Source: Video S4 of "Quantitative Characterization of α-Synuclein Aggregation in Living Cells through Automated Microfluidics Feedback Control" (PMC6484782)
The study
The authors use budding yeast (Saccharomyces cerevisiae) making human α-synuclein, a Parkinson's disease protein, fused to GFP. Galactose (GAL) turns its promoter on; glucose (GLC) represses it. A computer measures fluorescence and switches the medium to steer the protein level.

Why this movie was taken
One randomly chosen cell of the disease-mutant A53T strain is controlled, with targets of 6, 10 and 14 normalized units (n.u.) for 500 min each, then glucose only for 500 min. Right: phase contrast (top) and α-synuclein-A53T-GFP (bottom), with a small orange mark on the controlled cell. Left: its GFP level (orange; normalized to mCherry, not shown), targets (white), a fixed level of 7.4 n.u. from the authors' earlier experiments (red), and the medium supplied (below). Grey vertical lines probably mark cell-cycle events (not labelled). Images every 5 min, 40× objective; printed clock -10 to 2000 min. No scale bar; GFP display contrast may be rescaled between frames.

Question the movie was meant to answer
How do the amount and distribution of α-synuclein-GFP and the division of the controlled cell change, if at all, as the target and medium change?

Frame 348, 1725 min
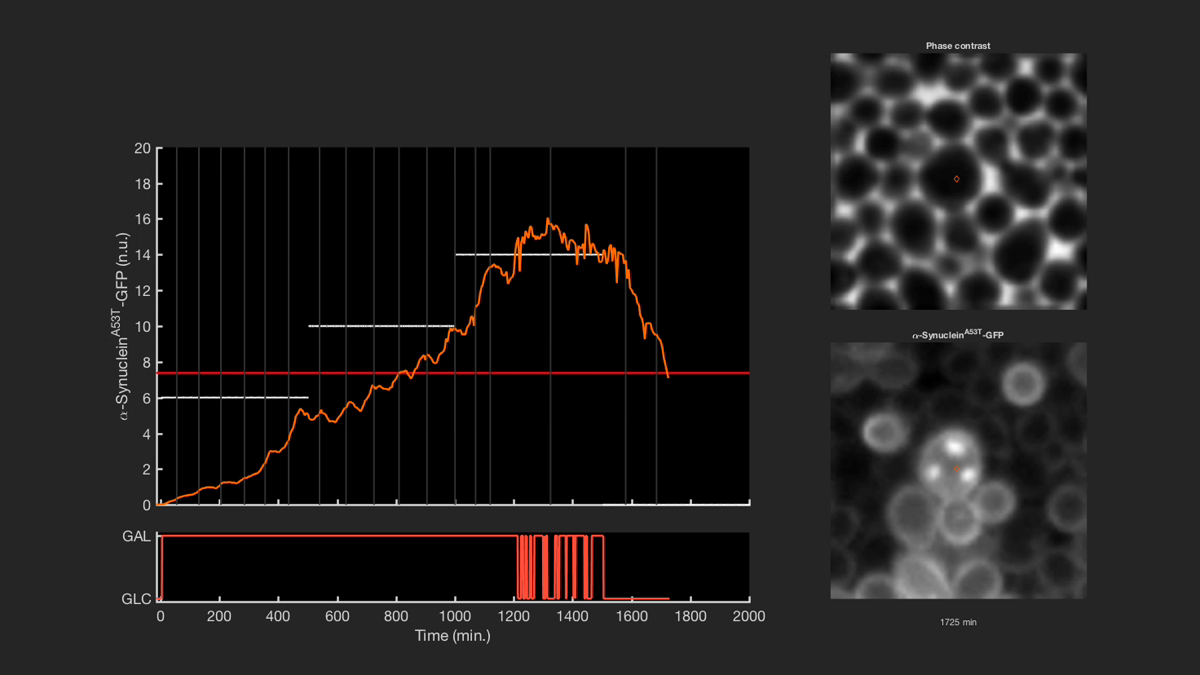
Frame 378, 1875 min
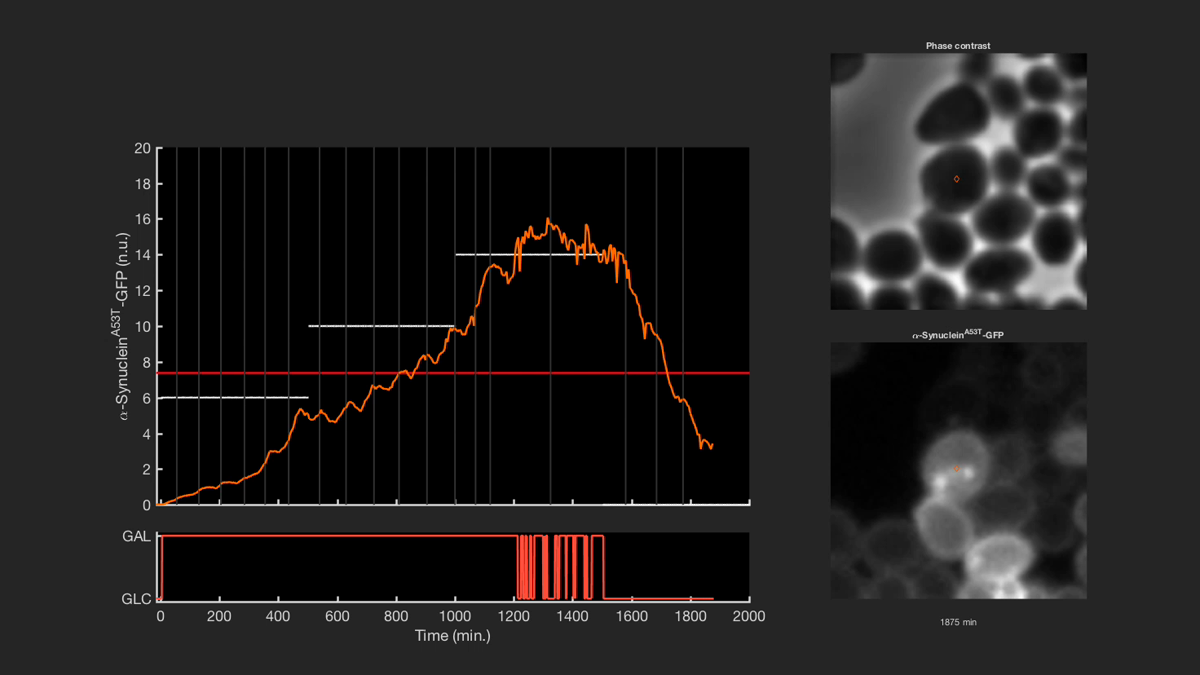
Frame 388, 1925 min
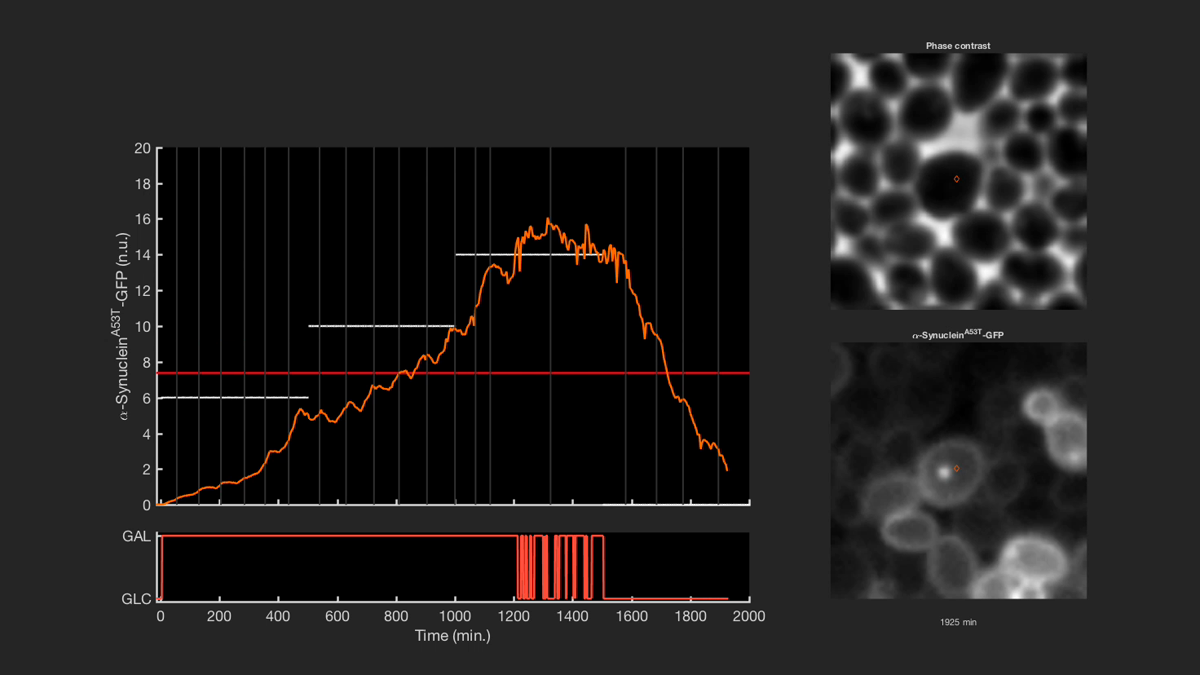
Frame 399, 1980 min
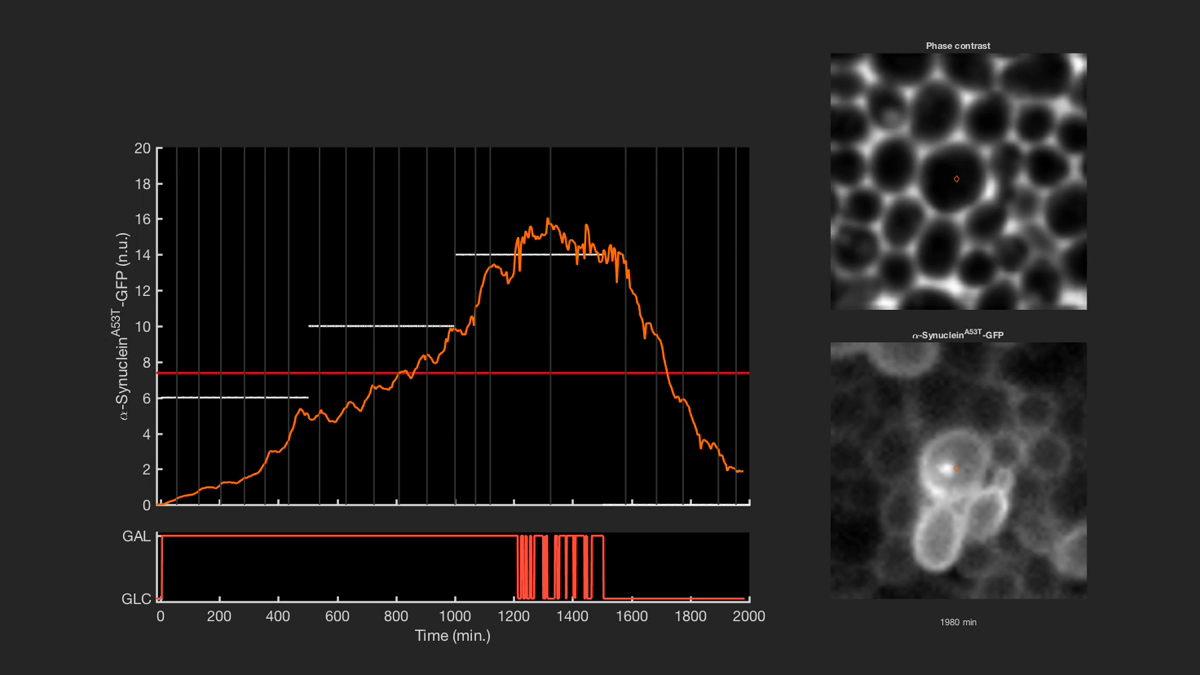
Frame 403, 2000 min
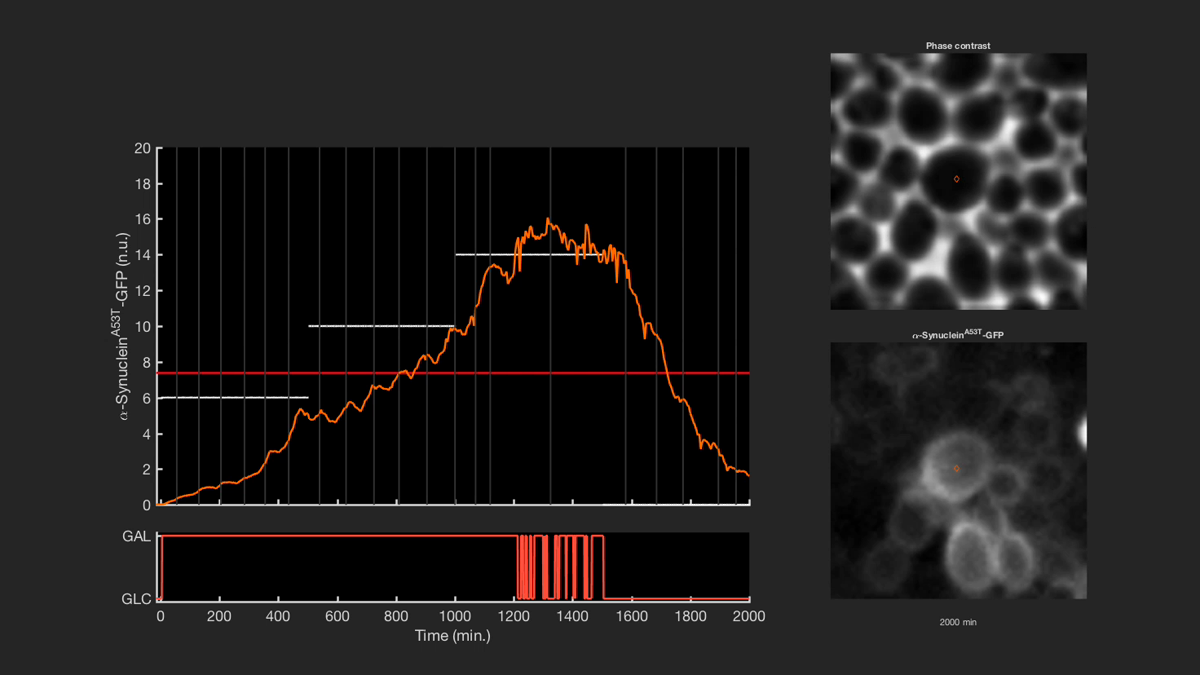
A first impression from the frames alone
Α-Synuclein is lost in steps that begin at budding lines, and the first step is the shallowest. Seen: after glucose starts near 1505 min the level stays near 14 n.u. until about 1570. It then falls in a staircase with pauses near 9.5-10 (1660-1690 min), 6 (1750-1775), 3.2-3.5 (1840-1890) and 2 (1930-1980). Drops start close to the lines at about 1580, 1685, 1775 and 1895 min. Read off the plot, each step leaves roughly 0.70, 0.6, 0.55 and 0.6 of the previous level. Established: bud growth exports diffusible protein once synthesis is repressed, and the authors report little loss before budding. Inference: loss comes in bursts gated by bud growth, not continuous turnover. The shallow first step could mean that foci held in the mother keep part of the pool from being exported. Residual mRNA or maturing GFP could also make it shallow.

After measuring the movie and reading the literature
Buds carry away synuclein in steps after shut-off
Once its synuclein gene is switched off, this yeast cell loses the protein mainly while growing buds, as the paper already reports; the size of the first loss follows bud size and how bright the bud is, and is the smallest loss in only some cells.

The cell makes synuclein-GFP until glucose arrives near 1505 min. The first reader saw its level fall in steps beginning at budding lines, with a shallow first step.

What failed or could not be tested comes first. The first step is not clearly the shallowest: it leaves 0.76 from bud to division but 0.675 from bud to next bud, when step four leaves 0.69. In Figure 6 it is shallowest in 2 of 4 other cells. The first pause is weak, and a 40-min shift of the phases fits as well, so onset timing is not fixed. mCherry and arrested cells are not in the movies.

What holds: in this one cell the level is flat before budding and falls in 4 of 4 budded phases, and two of three unbudded gaps are flat or nearly so. The other cells' plotted traces also fall in budded phases (4 of 4).

I then asked from the pictures alone how much GFP the bud takes. At the first division of the four Video S5 cells, the mother's share was 0.64, 0.52, about 0.45 and about 0.71, against 0.64, 0.55, 0.45 and 0.70 left in the traces. The main cell gave about 0.66, against 0.675 or 0.76 depending on endpoint. Sharing with the bud is enough, within error, to account for most of the loss. Two later cycles fit less well: main cycle 4 and PMSF cycle 2.

Why do first steps differ? The MG132 cell's deep drop goes with a bud larger than its mother. Foci may also matter: buds were dimmer than the mother in 3 of 3 cells with visible foci at first division, and not in 2 of 2 whose foci were gone or faint. But haze from foci would look the same, and the main cell's fourth bud is bright despite a focus. Retention is seen only as a brightness difference; the cause is untested, and its effect on step depth is small, at most about 0.1.

The source paper plots this trace with budded phases, reports the same steps, models 38% loss per division and names dilution as the main driver. Figure S3 shows below-threshold clearance only as population averages. The nearest other paper opened, a partitioning model, gives the same 38% for free protein and less for aggregates. What is left is a lead of five cells on foci and bud brightness.

Verdict: bud-phase loss is confirmed and already reported; the shallow first step is not a general rule.

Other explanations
1. Foci keep part of the pool in the mother, making step 1 shallower than it would be (about 45% that this contributes; about 10% that it is the whole cause of the shallow look). Against first: first step is shallowest in 2 of 4 S5 cells; main-cell foci fraction rises again to 0.08-0.14 in cycle 4 while the bud is as bright as the mother; haze from foci gives the same sign; no perturbation was made. For: where foci were visible at the first division the bud was dimmer than the mother in 3 of 3 cells (bud/mother median 0.72-0.82 main; 0.78 S5 untreated; 0.54-0.60 PMSF). Where foci were gone or faint it was not dimmer in 2 of 2 (1.08 rapamycin; 1.00-1.03 MG132, a check, where faint foci remain). In the S5 untreated cell the ratio rose to 1.02 and 0.95 in cycles 2-3, where spots are not obvious in the pictures. Excess over volume-only dilution is small: about 0.03-0.08 in main cycle 1, 0.08-0.10 in PMSF, about 0.01 in MG132.
2. Choice of endpoints and noise make step 1 look shallow in the main movie (about 50% as a main reason). For: 0.76 against 0.675.
3. Residual mRNA or maturing GFP (about 15%). Against: no rise in the 70 min before the bud. Not excluded.
4. Bud size. Against in the main cell: bud 1 is no smaller than later buds (mother outline poorest there, 57-72% of edge points). For in MG132: the large bud matches the deep drop.
5. Continuous proteolysis as the main route (about 10%). Against: flat pre-bud phase; paper's drop per division is little changed by inhibitors.
6. Segmentation or mCherry steps: mCherry is not shown. The GFP-only share agrees with the traces, which speaks against this.

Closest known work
PMC6484782 (opened; source, nearest): same stepwise loss and dilution explanation in n=25, 14, 24 and 48 cells. Left over: bud/mother brightness and first-step depth in relation to foci and bud size. 
PMC4347614 (opened, passages): partitioning model; bud gets 38% at full volume-based equilibrium and about 10% for slow aggregates. Same principle for retention; not synuclein, no shut-off trace. 
PMC4014446 (opened, passages): culture-level clearance of synuclein inclusions in yeast, linked to autophagy; no single-cell steps in the passages read. 
PMC4496687 and PMC4635334 (not opened; search openings only): synuclein aggregate clearing in yeast; an age-associated deposit kept by mothers.

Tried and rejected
Single-rate gate: no better than an exponential. Gate-shift control: second good fit at +40 min, so no onset claim. First ellipse run returned nothing; rerun as a check. Fixed-circle foci fraction in S5 gave near zero in cells with visible spots, so presence of foci there is by eye. Automatic watershed in S5 gave sound outlines only for untreated cycles 1-3 and rapamycin cycle 1; all other outlines merged cells or took the wrong neighbour and were discarded. MG132 and PMSF were redone with manual ellipses after following the buds. Absolute GFP between frames was not compared because display scaling varies.

